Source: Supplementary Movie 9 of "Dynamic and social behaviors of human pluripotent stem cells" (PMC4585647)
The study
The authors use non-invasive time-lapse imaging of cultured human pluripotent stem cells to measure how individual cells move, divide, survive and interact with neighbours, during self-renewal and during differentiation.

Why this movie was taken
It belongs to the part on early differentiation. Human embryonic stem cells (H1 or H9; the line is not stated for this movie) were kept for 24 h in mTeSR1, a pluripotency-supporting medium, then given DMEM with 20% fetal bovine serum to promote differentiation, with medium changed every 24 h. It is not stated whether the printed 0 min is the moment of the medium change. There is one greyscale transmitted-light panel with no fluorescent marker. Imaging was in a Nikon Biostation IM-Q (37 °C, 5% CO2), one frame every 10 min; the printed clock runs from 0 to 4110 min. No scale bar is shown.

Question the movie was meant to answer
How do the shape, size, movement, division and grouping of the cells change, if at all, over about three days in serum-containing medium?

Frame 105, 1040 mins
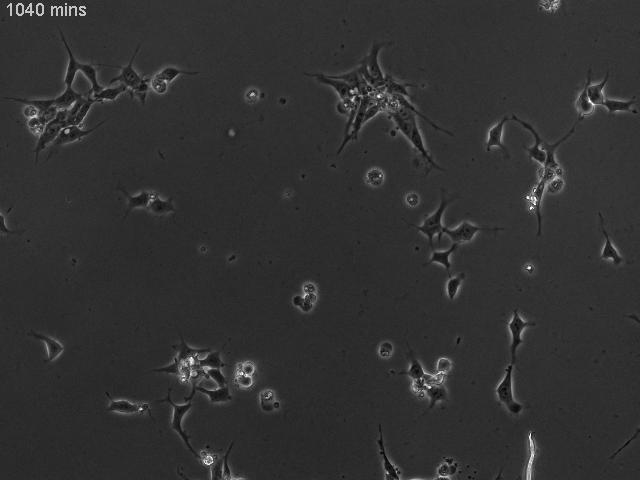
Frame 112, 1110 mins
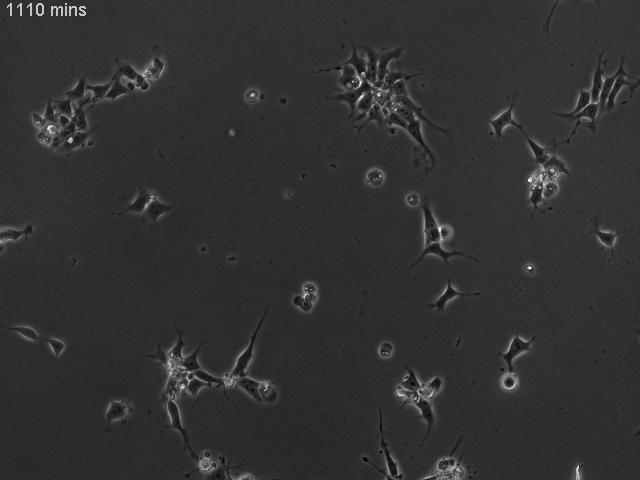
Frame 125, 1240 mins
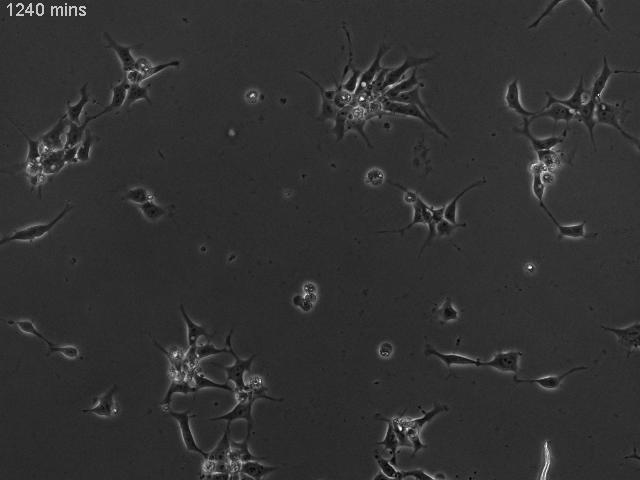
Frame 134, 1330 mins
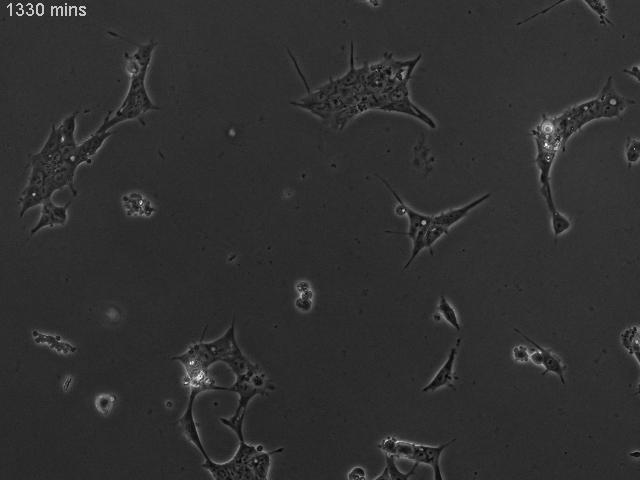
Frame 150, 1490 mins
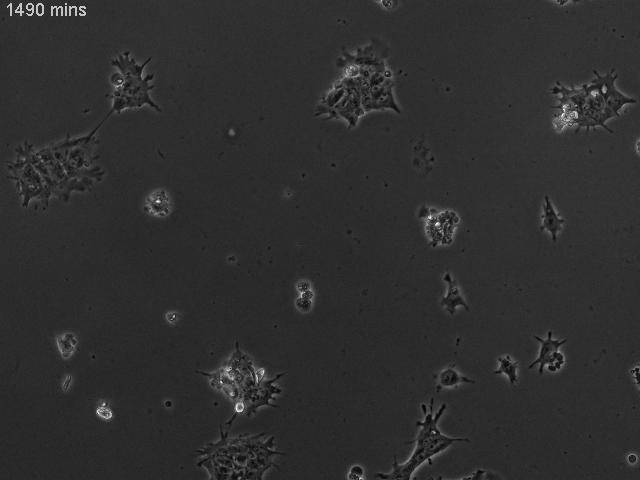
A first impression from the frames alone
Field-wide change from branched groups to smooth islands at the first fluid exchange, absent at the second. Seen: between 1300 and 1320 min branched groups become smooth-edged islands with blurred borders as loose bodies vanish. The upper-central island loses about 40% of its area by 1390 min. At 2710 min loose cells again vanish within one frame, yet the sheets do not contract. Established: the Rho-ROCK-myosin pathway governs contraction and contact building in dissociated human pluripotent cells, and serum lipids can activate RhoA. Inference: fluid flow alone is a poor explanation. First serum exposure and loss of a plating ROCK inhibitor remain rival causes, and neither event is marked in the movie. Flat sheets may also simply resist better.

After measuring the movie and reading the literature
Stem cell clusters merge, then shrink, after medium change
About 22 hours into one film, at the moment loose debris is washed away, spidery groups of human stem cells merged and 7 of 9 measured groups shrank by more than a fifth within 90 minutes, which a second wash a day later did not cause.

The cause of this event cannot be settled from these films: no movie separates serum from loss of inhibitor, there is no myosin marker, and the exchange is not labelled. What follows is one exchange in one field.

For its first 22 hours the film shows human embryonic stem cells as spidery, long-tailed cells in loose chains and clusters. Between 1300 and 1310 min loose bodies vanish. A score for vanishing objects, independent of cell shape, picks out two strong events, at frames 131 and 271, so the first reader placed both fluid exchanges correctly.

After the first, bright outlines between neighbours disappear within 20 minutes: brightness variation in the upper-central cluster falls from 22 to 14. Groups then pull in. Seven of nine measured groups fall below 0.8 of their area within 90 minutes, median 0.67; ordinary windows give medians of 0.87 to 1.10. The upper-central cluster loses 37-39%, partly through thin arms detaching. Measured from 40 minutes earlier, two other groups lose only 12-16%, so the size of the effect varies. The smooth edge is temporary. At the second exchange 1 of 7 objects, or 0 of 6 counted from the frame after, shrinks that far, though one isolated cell narrows and blebs.

Flow alone is unlikely: washes in Movies 2, 8 and 11 that removed more objects cause no contraction, although few branched cells were available for that test. Composition is the better reading. The Methods schedule a switch from mTeSR to 20% serum after 24 h, by perfusion, and the first exchange fits that time.

Movie 2 complicates this. Without serum, its cells turn from distinct outlines to blebbing, merged groups 40-70 min into imaging, after the ROCK inhibitor thiazovivin was washed out. It shows no net area loss (median 1.02), and the spot count that registers its blebbing is flat in Movie 9, so the likeness is partial and by eye. The 22 h of tailed cells in Movie 9 would fit inhibitor never fully removed, but the Methods say it was removed, and Movie 8 cells are branched too. I put serum at 45% and inhibitor loss at 40%.

The paper does not report the event; Supplementary Fig. S5b plots area about a day apart. ROCK control of ES-cell cohesion, and its recovery on inhibitor removal, are established (PMC2500174). What is left as new is the fast timing at an exchange, seen once. The practical message is that measurements from this film straddle an abrupt change of state that coincides with a medium exchange.

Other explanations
1. Loss of ROCK inhibitor (40%). For: Movie 2 (no serum) turns from clear outlines to blebby, merged groups at frames 5-8, dark-spot density 15.0 to 17.7 and staying up; its later exchange causes no contraction (0 of 7). Movie 9 shows no such early change and grows long tails instead. Against: Methods say thiazovivin was removed before imaging; Movie 2 shows no net area loss (1.02) and the dark-spot index is flat in Movie 9, so the match is by eye. Movie 8 and early Movie 11 cells are also branched in medium without recorded inhibitor, so a branched shape does not prove inhibitor.
2. Serum, e.g. LPA through RhoA (45%). For: the protocol places first serum here; a second change of the same serum adds no step. Against: Movie 2 suggests serum is not needed for merging and blebbing.
3. Flow or shear alone (about 5%). Against: washes that removed more objects (Movies 2, 8, 11 and frame 271) caused no contraction. Limit: most of those cells were already compact; Movie 8's branched groups stayed branched, but n is 2-3. Flat sheets may simply resist.
4. Withdrawal of an mTeSR component, temperature or osmotic step (about 10%): not separable.
5. Focus or display artefact (<2%): fixed debris stays sharp and shape changes for 80 min.

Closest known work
Nearest opened: PMC2500174 (passages). Rho-ROCK-myosin controls cell-cell integrity in ES cells; on Y-27632 removal, time-lapse shows mouse ES cells regaining multicellular contact; human ES cells also reverted after replating without inhibitor. Same: scattered cells to cohesive groups. Left as new: only the timing, merging in 10-20 min and shrinkage over 90 min at a medium exchange in human cells, seen once.
Abstract only: PMC9520027, FBS through LPA promotes apical junctions in mouse mammary epithelium; PMC2621239, lysophospholipids and morphology of human ES-derived neuroepithelial cells; PMC2820554, ROCK inhibitor makes mouse ES cells grow as individual cells.
Five searches only.

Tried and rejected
Frame-difference peaks did not isolate the exchanges (late frames rank higher); the lost-spot score did. A texture 'bleb' index fell at the event (0.261 to 0.217) because halo contrast dominates it, and also fell in Movie 2 (0.402 to 0.353). A dark-spot count picks up Movie 2's blebbing (15.0 to 17.7) but is nearly flat in Movie 9 (12.5 to 13.0), so it does not support the match. Focus change and duplicated frames were rejected; flow alone is disfavoured, not excluded. Movies 3a and 10 gave no usable comparison.

